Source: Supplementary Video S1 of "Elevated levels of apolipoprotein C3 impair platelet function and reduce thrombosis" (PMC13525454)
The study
The authors ask how apolipoprotein C3 (apoC3), a protein carried mainly on triglyceride-rich lipoproteins, affects the function of platelets, the small anucleate blood cells of haemostasis. Most experiments use platelets isolated from healthy human volunteers and given apoC3 or buffer.

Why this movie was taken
It follows platelets as they settle and adhere on a coated slide (fibronectin in the methods and figure legend; the results text says fibrinogen). Washed platelets were stained with the membrane dye CellMask orange (shown white on black) and incubated for 10 min with PBS (left panel, control) or 25 µg/mL apoC3 (right panel) before seeding. Confocal fluorescence imaging; the methods give duplicate images every 4 min over 65 min. The printed clock gives minutes after seeding, from 5 to 65 min. No scale bar is visible in the frames supplied.

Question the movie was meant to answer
How do the number, area and shape of platelets on the surface change over time, and do the two treatments differ?

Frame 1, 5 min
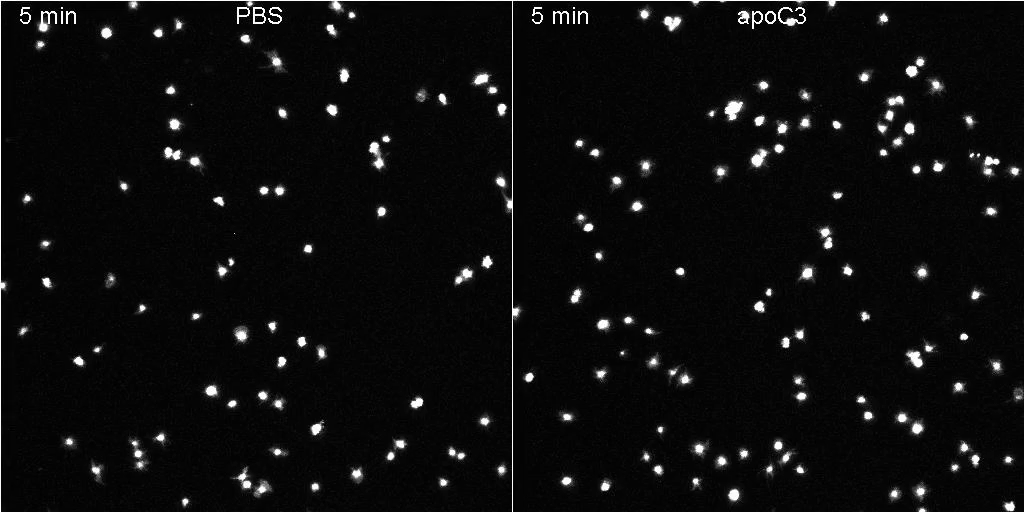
Human platelets are making first contact with an adhesive protein and starting to change from resting discs into anchored, spreading cells. From other work, integrins, chiefly αIIbβ3 (plus α5β1 on fibronectin), grip such a coating and signal inward through Src-family kinases and Syk. Actin then builds filopodia and, through Rac and Arp2/3, lamellipodia that fill the gaps between them; released ADP and thromboxane A2 reinforce the response. The extra surface comes from membrane folds and the open canalicular system, so no growth is needed. The experiment asks whether ten minutes with apoC3 alters how many platelets attach, or how fast and far they spread.

At 5 min, most platelets in both fields are still compact, with CellMask-stained membrane concentrated in a small bright body. Some already extend short spikes, and a few have a faint skirt of thin membrane, so the population is not synchronised, probably because cells land at different times. Most sit singly, with a few small clusters. The apoC3 field already holds somewhat more platelets, and fringed or spiky ones seem more common there. That could mean faster capture and activation, but uneven seeding in a single field could also explain it, and one time point gives no rates.

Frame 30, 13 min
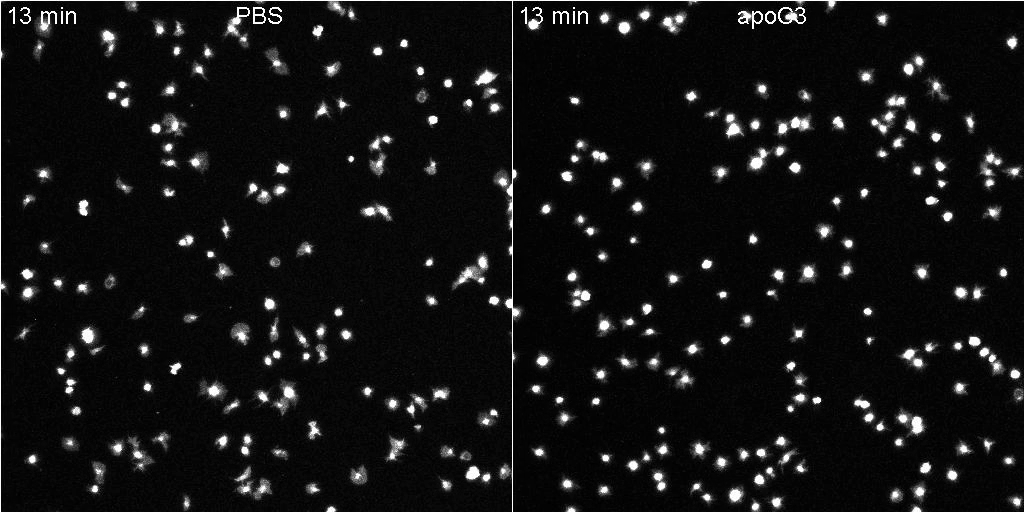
Both populations are still recruiting platelets, but attachment and membrane spreading now seem to be separating. Between 5 and 13 min the control count nearly doubles and the apoC3 field gains about half again, so apoC3's early lead in number narrows. Roughly a fifth of the isolated control platelets have already thinned into fans, angular sheets or a nearly round disc with little bright centre left, as expected if Rac- and Arp2/3-driven lamellipodia are filling in between filopodia. Almost every apoC3 platelet keeps a compact bright body with a short spiky fringe, including those present since 5 min, so late landing alone does not explain their shape. Among platelets followed from 5 min, the footprint grows by about half in the control and a quarter with apoC3. This weakens the earlier idea of faster activation with apoC3; these cells attach and make spikes but are probably slower to form sheets. The control display is brighter, which exaggerates its thin membrane, and single isolated cells of the two groups still have similar footprints.

In the apoC3 field, some compact platelets shift or vanish while fringed neighbours stay put, suggesting that early contacts are reversible until adhesions strengthen.

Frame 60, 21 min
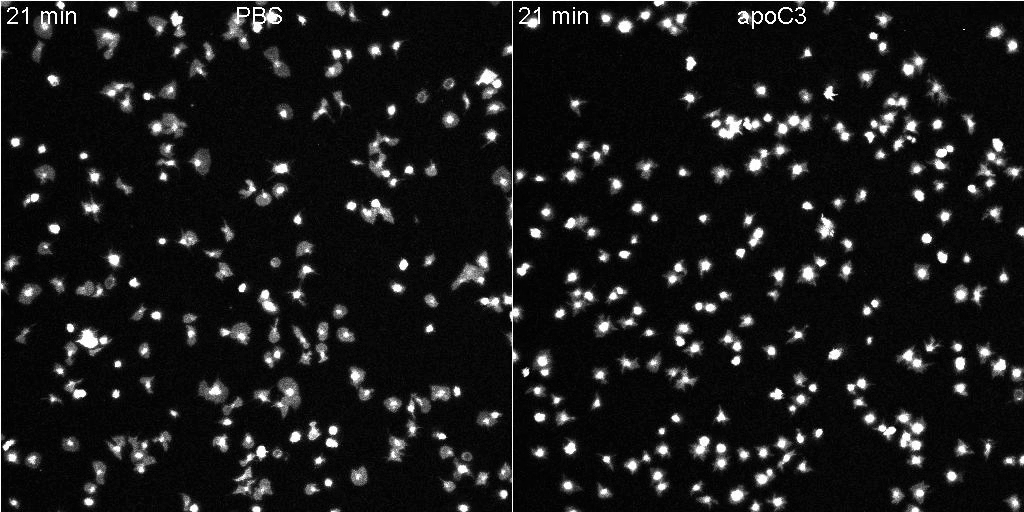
The control platelets are moving from spiky attachment into full spreading, while the apoC3 platelets keep accumulating and widen without flattening their centres. Several control cells that had partial skirts at 13 min are now broad, nearly round sheets around a small bright centre. In many the central body has dimmed as the sheet widened, which fits folded membrane being unfolded outward and is hard to explain by display brightness alone. The remaining bright centre is probably where organelles and internal membranes gather.

In the apoC3 field, well-anchored star-shaped platelets hold their place for 8 min and one mainly extends longer arms. Their footprint still grows, by a proportion similar to that of anchored control cells, although a brighter apoC3 display at 21 min inflates the gain. Nearly all keep an intensely bright body, whereas over half of the control platelets followed from 5 min have lost theirs. Filopodia, adhesion and some outward growth therefore work, so the weak step is probably moving membrane from the centre into a thin lamellipodial sheet.

Both fields still gain compact newcomers, but the apoC3 lead in number now seems to widen again, so its earlier narrowing was not a lasting trend. Some newcomers land beside or on attached cells, and one small apoC3 cluster rearranges between 17 and 21 min, suggesting loose platelet-platelet contacts.

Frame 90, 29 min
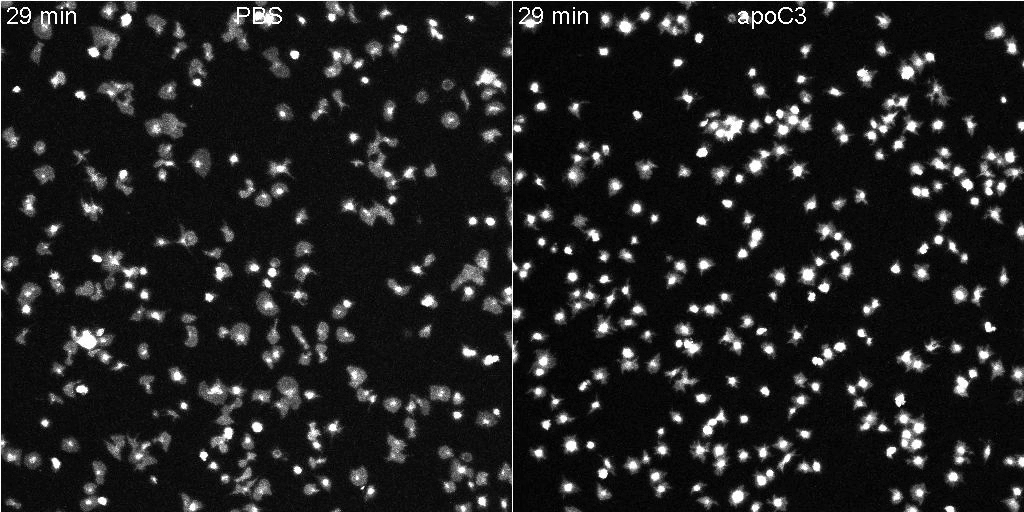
The control platelets now seem to be in two phases: early spreaders are near their final area, while later arrivals repeat the same programme. Several broad sheets keep almost the same outline from 21 to 29 min, as expected if actin-driven protrusion is now balanced by membrane tension and actomyosin pull. Meanwhile some control cells that were compact at 21 min have gained skirts, and their bright centres have shrunk. The control background is brighter again at 29 min, so faint skirts there may be overstated.

In the apoC3 field, long-anchored star-shaped platelets still hold position. A few show more membrane between their spikes, so lamellipodia are probably slowed or limited rather than abolished.

Compact apoC3 platelets keep arriving, often beside attached ones, but some leave: one bright cell gone by 25 min left no remnant, and another present at 25 min is missing at 29. The larger apoC3 count therefore reflects net gain over loss, not uniformly firmer adhesion.

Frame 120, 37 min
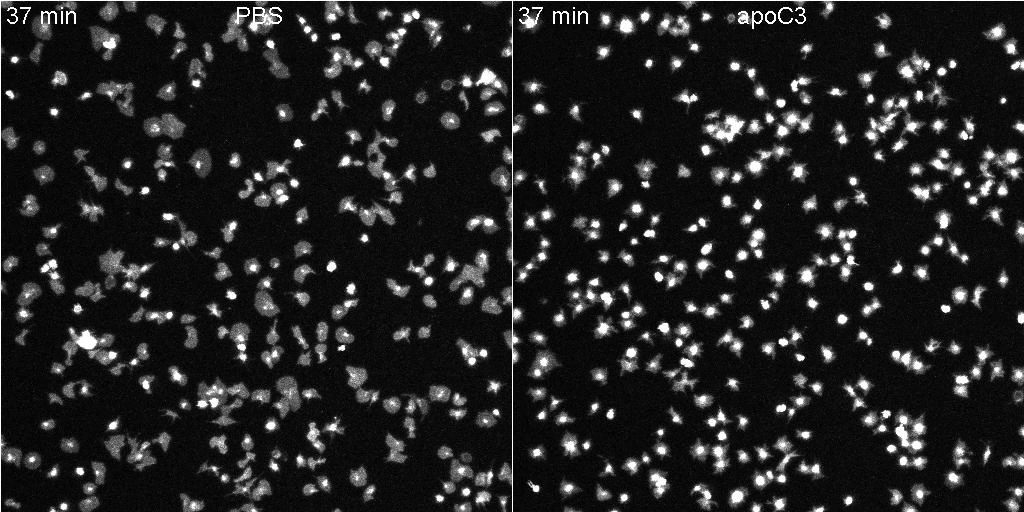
The two populations are holding different shapes while cells still come and go. In the control, early sheets keep nearly the same outlines, while one spiky group widens into a broad sheet by 37 min, so late arrivals can still spread fully. A few compact control platelets disappear too, so reversible attachment is not specific to apoC3.

In the apoC3 field, some compact platelets present at 29 min have sprouted spikes by 37, and several anchored stars have slightly fuller fringes. Among cells followed from 5 min, the apoC3 footprint is now only about a tenth smaller than the control's. The larger difference is in how membrane is arranged: more than four in five of these apoC3 cells keep a bright central body, against fewer than one in ten controls. That supports slowed flattening and sheet formation over simple late landing. The two fields now have matching backgrounds, so unequal display is an unlikely explanation.

Several compact apoC3 cells leave while star-shaped neighbours stay, including one beside a persistent star. Spikes therefore accompany firmer anchorage, probably through integrin contacts linked to actin. Weak integrin signalling to Rac is one possible cause of the stall, but membrane dye cannot test it.

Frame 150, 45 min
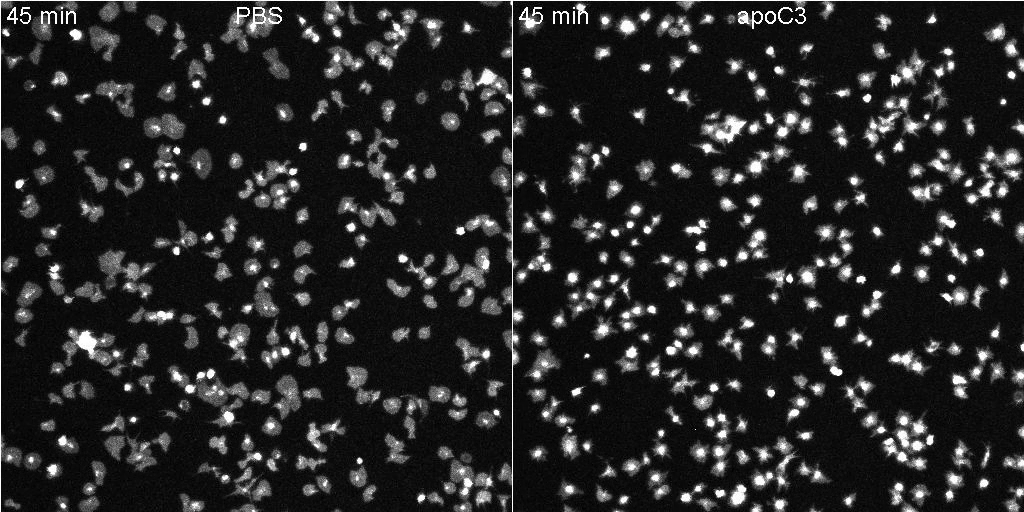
Both populations are now mostly maintaining their shapes, but a few apoC3 platelets are moving past the spiky stage late. In the lower part of the apoC3 field, one platelet that first appeared at about 25 min widens into a kidney-shaped sheet as its bright body fades between 37 and 45 min. A star at the centre of the field first sharpens its spikes, then sends long filopodia to one side while its centre dims. That loss of central signal fits folded membrane being drawn outward, and a brighter display cannot explain it, although the grainier apoC3 background at 45 min may flatter fringes elsewhere. Actin-driven sheet formation therefore remains possible, which strengthens the case for a slowed or raised-threshold step rather than an abolished one. Most other anchored apoC3 platelets keep their bright bodies.

Control sheets barely change outline, consistent with balanced protrusion and tension. Compact cells still turn over in both fields: some bright apoC3 singles and pairs vanish or shift within 4 min, while others land, one beside the star with the new long arms. Neither field shows a clear large change in platelet number, so recruitment is probably slowing.

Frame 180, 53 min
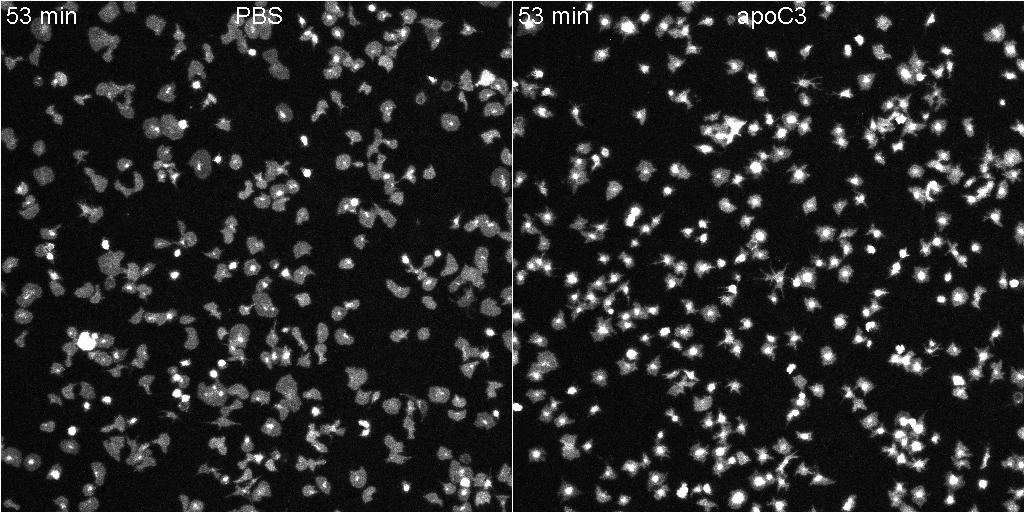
The apoC3 platelets are still rearranging membrane late, and for many of them this means slow flattening of the bright centre. Among cells followed from 5 min, about three quarters had an intensely bright body at 45 min and somewhat under three fifths have one at 53, though mild overall fading may add to this. In the lower part of the field one spiky group loses its centre and becomes a broad flat sheet, and the kidney-shaped cell holds its sheet. Sheet formation is therefore uneven and slow, not blocked.

A few apoC3 platelets send membrane into filopodia instead. The central star that reached to one side at 45 min has long, fine arms in several directions by 53, with a dim centre and little web between them, and a star higher in the field also lengthens its arms. In other work, platelets lacking Rac1, Arp2/3 or the WAVE subunit CYFIP1 fail to form proper lamellipodia, and those lacking CYFIP1 still make filopodia (PMC10886774). Weak activity of that pathway is plausible, though untested here.

One compact apoC3 platelet grows spikes between 45 and 49 min, so early activation remains quick. Other compact singles and pairs leave as new ones land. Control sheets keep their outlines while compact cells come and go, consistent with a stable spread state.

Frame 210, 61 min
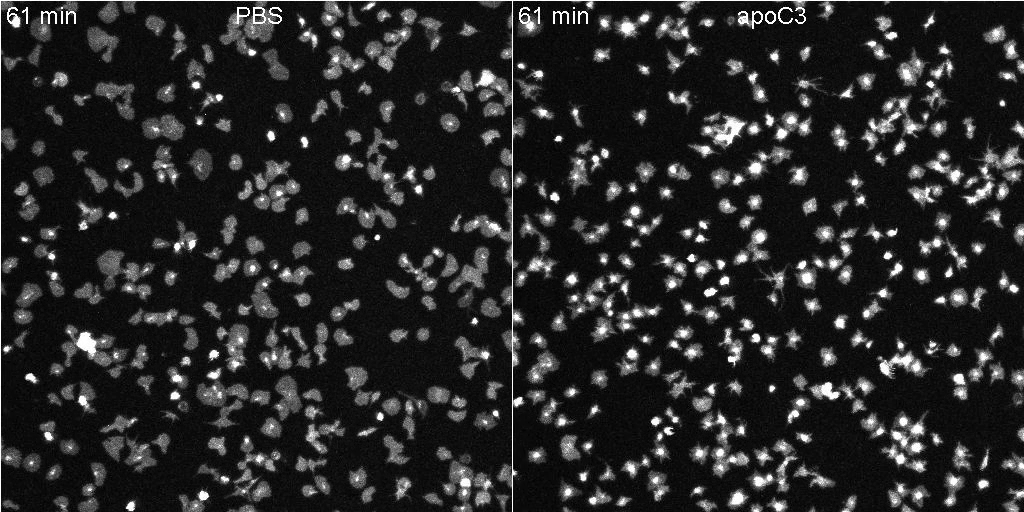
Both populations are close to a steady shape, and most change now comes from platelets that are not firmly anchored. Control sheets hold their outlines while a few compact cells appear or leave around them. Most apoC3 stars also stay in place with little added web, so eight more minutes do not bring them to the control shape, although one platelet low in the field seems to flatten as its centre fades.

The central long-armed apoC3 platelet keeps most of its filopodia and lengthens or bends a few of them. Its arms therefore remain dynamic, probably through actin assembly and retraction, without lamellipodia filling between them.

Bright compact apoC3 cells still shift, vanish or gather beside attached stars, and a bright clump forms next to one by 61 min. The comb-like edge on one newcomer is probably a loose cell moving during the scan, not filopodia. This suggests that late contacts are still weak, whether with the coating or with other platelets.

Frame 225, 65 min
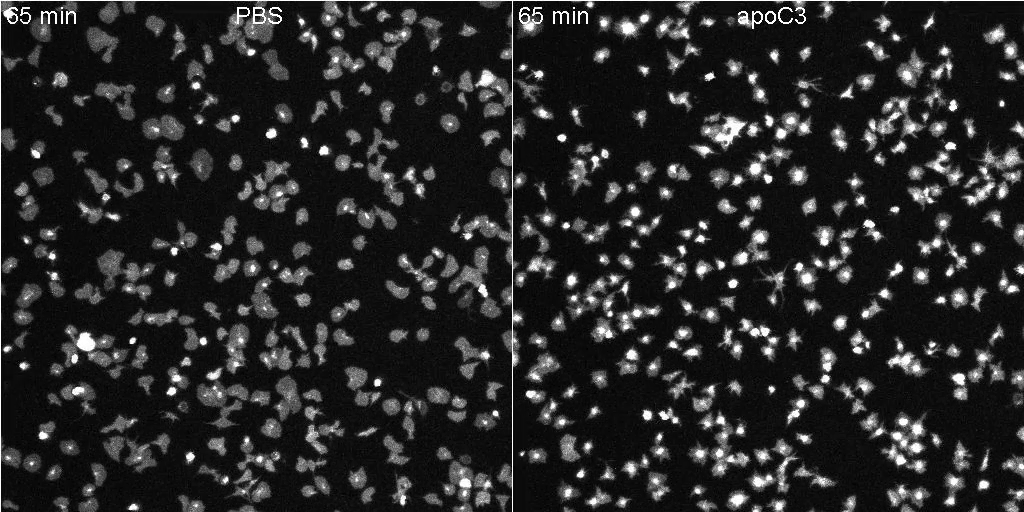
The two populations finish in different, nearly stable states: control platelets mostly as broad, thin sheets, and apoC3 platelets as a mixture of stars and small fringed cells, most with bright centres. Neither group of anchored cells changes much between 61 and 65 min. The central long-armed apoC3 platelet keeps most of its filopodia and still fills little web between them.

Loosely held apoC3 cells account for most of the change. The bright clump beside an attached star is gone by 65 min while the star remains, and the comb-edged newcomer has also left, which supports the reading of a loose cell moving during the scan. Other compact platelets now sit beside anchored ones. In the control, compact cells also appear among unchanged sheets.

Over the hour both fields gain about 200 platelets, so apoC3's small final lead is no larger than its lead at 5 min and may only reflect seeding. The average apoC3 footprint is about a tenth smaller, and the cells followed from 5 min have caught up in footprint. The lasting difference is in flattening: about 60% of apoC3 platelets still have an intensely bright body, against about 12% of controls. In other work purified apoC3 binds platelets partly through αIIbβ3 and reduces its activation (PMC12468529), so weak integrin signalling to Rac and Arp2/3 is a plausible cause. Membrane dye cannot show it, and one field per treatment cannot establish it.

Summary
Platelets attach through integrins that, from other work, signal to actin: filopodia form first, then lamellipodia fill the gaps using membrane unfolded from internal stores. At 5 min most cells in both fields were compact, some with spikes, and the apoC3 field held more. Both populations gained cells fairly steadily to about 37 min and slowly later. By 13–21 min many control platelets were becoming broad sheets while their bright centres dimmed, as expected if stored membrane moves outward. Early spreaders then held their outlines to 65 min, probably with protrusion balanced by tension, while later arrivals repeated the sequence, losing most of their bright centre within about 12 min.

ApoC3 platelets attached, made spikes and widened, but kept bright centres far longer. Their fringes filled slowly, and their centres dimmed gradually from about 37 min, so the step looks delayed rather than blocked; a few grew long arms. Compact cells came and went in both fields, so attachment was reversible until cells anchored. In other work purified apoC3 binds platelets partly through αIIbβ3 and reduces its activation (PMC12468529), so weak integrin-to-Rac/Arp2/3 signalling could explain the delay, but this is a guess.

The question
The movie answers this partly. Number rises from about 70 to 274 in the control and from about 92 to 292 with apoC3. The lead is about 20 cells at 5 min, about 34 at 29–37 min and about 18 at 65 min, when touching cells make counts unreliable; net gain is the same in both. A true difference in attachment is therefore not shown. Area per platelet rises strongly in the control and is near its plateau by about 29–37 min. With apoC3 it rises more slowly and averages about a tenth less at 65 min, but cells followed from 5 min reach the control footprint by then, and total covered area is nearly equal. Shape and membrane distribution differ most clearly: at 65 min about 60% of apoC3 platelets keep an intensely bright body, against about 12% of controls, and more of them look starred. This difference is convincing within these fields. Backgrounds match from about 37 min, so unequal display affects mainly earlier faint edges. One field per treatment cannot establish a general effect.

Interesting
One central apoC3 platelet, and another near the top of the field, have long, fine filopodia at 53 and 65 min with little web between them. Membrane supply and protrusion may therefore work while sheet formation fails. Platelets lacking CYFIP1, which links Rac1 to Arp2/3, also keep filopodia without full lamellipodia (PMC10886774). I am confident of the shape, less of the cause. Test with live actin imaging, Rac-GTP assays and Rac or Arp2/3 inhibitors.

Compact platelets leave or shift while spread and spiky neighbours stay. Within 4 min about a quarter of compact bright cells vacate their spot, against about 2% of the others, with similar rates in both treatments. Early capture may be reversible until integrins link to actin. I am fairly sure of the turnover, but 4 min sampling hides dwell times. Test with faster imaging, αIIbβ3 blockade and a gentle flow challenge.

One control crescent near the left of the field, around a bare gap at 53 and 65 min, is probably two platelets and not one migrating cell. A bright newcomer lies beside a small angular sheet at 37 min, touches its tip at 41 and spreads into a continuous outline with it by 45. I am fairly confident of the sequence, less of why the gap stays bare. Test by mixing platelets stained with two dyes and labelling the coating.

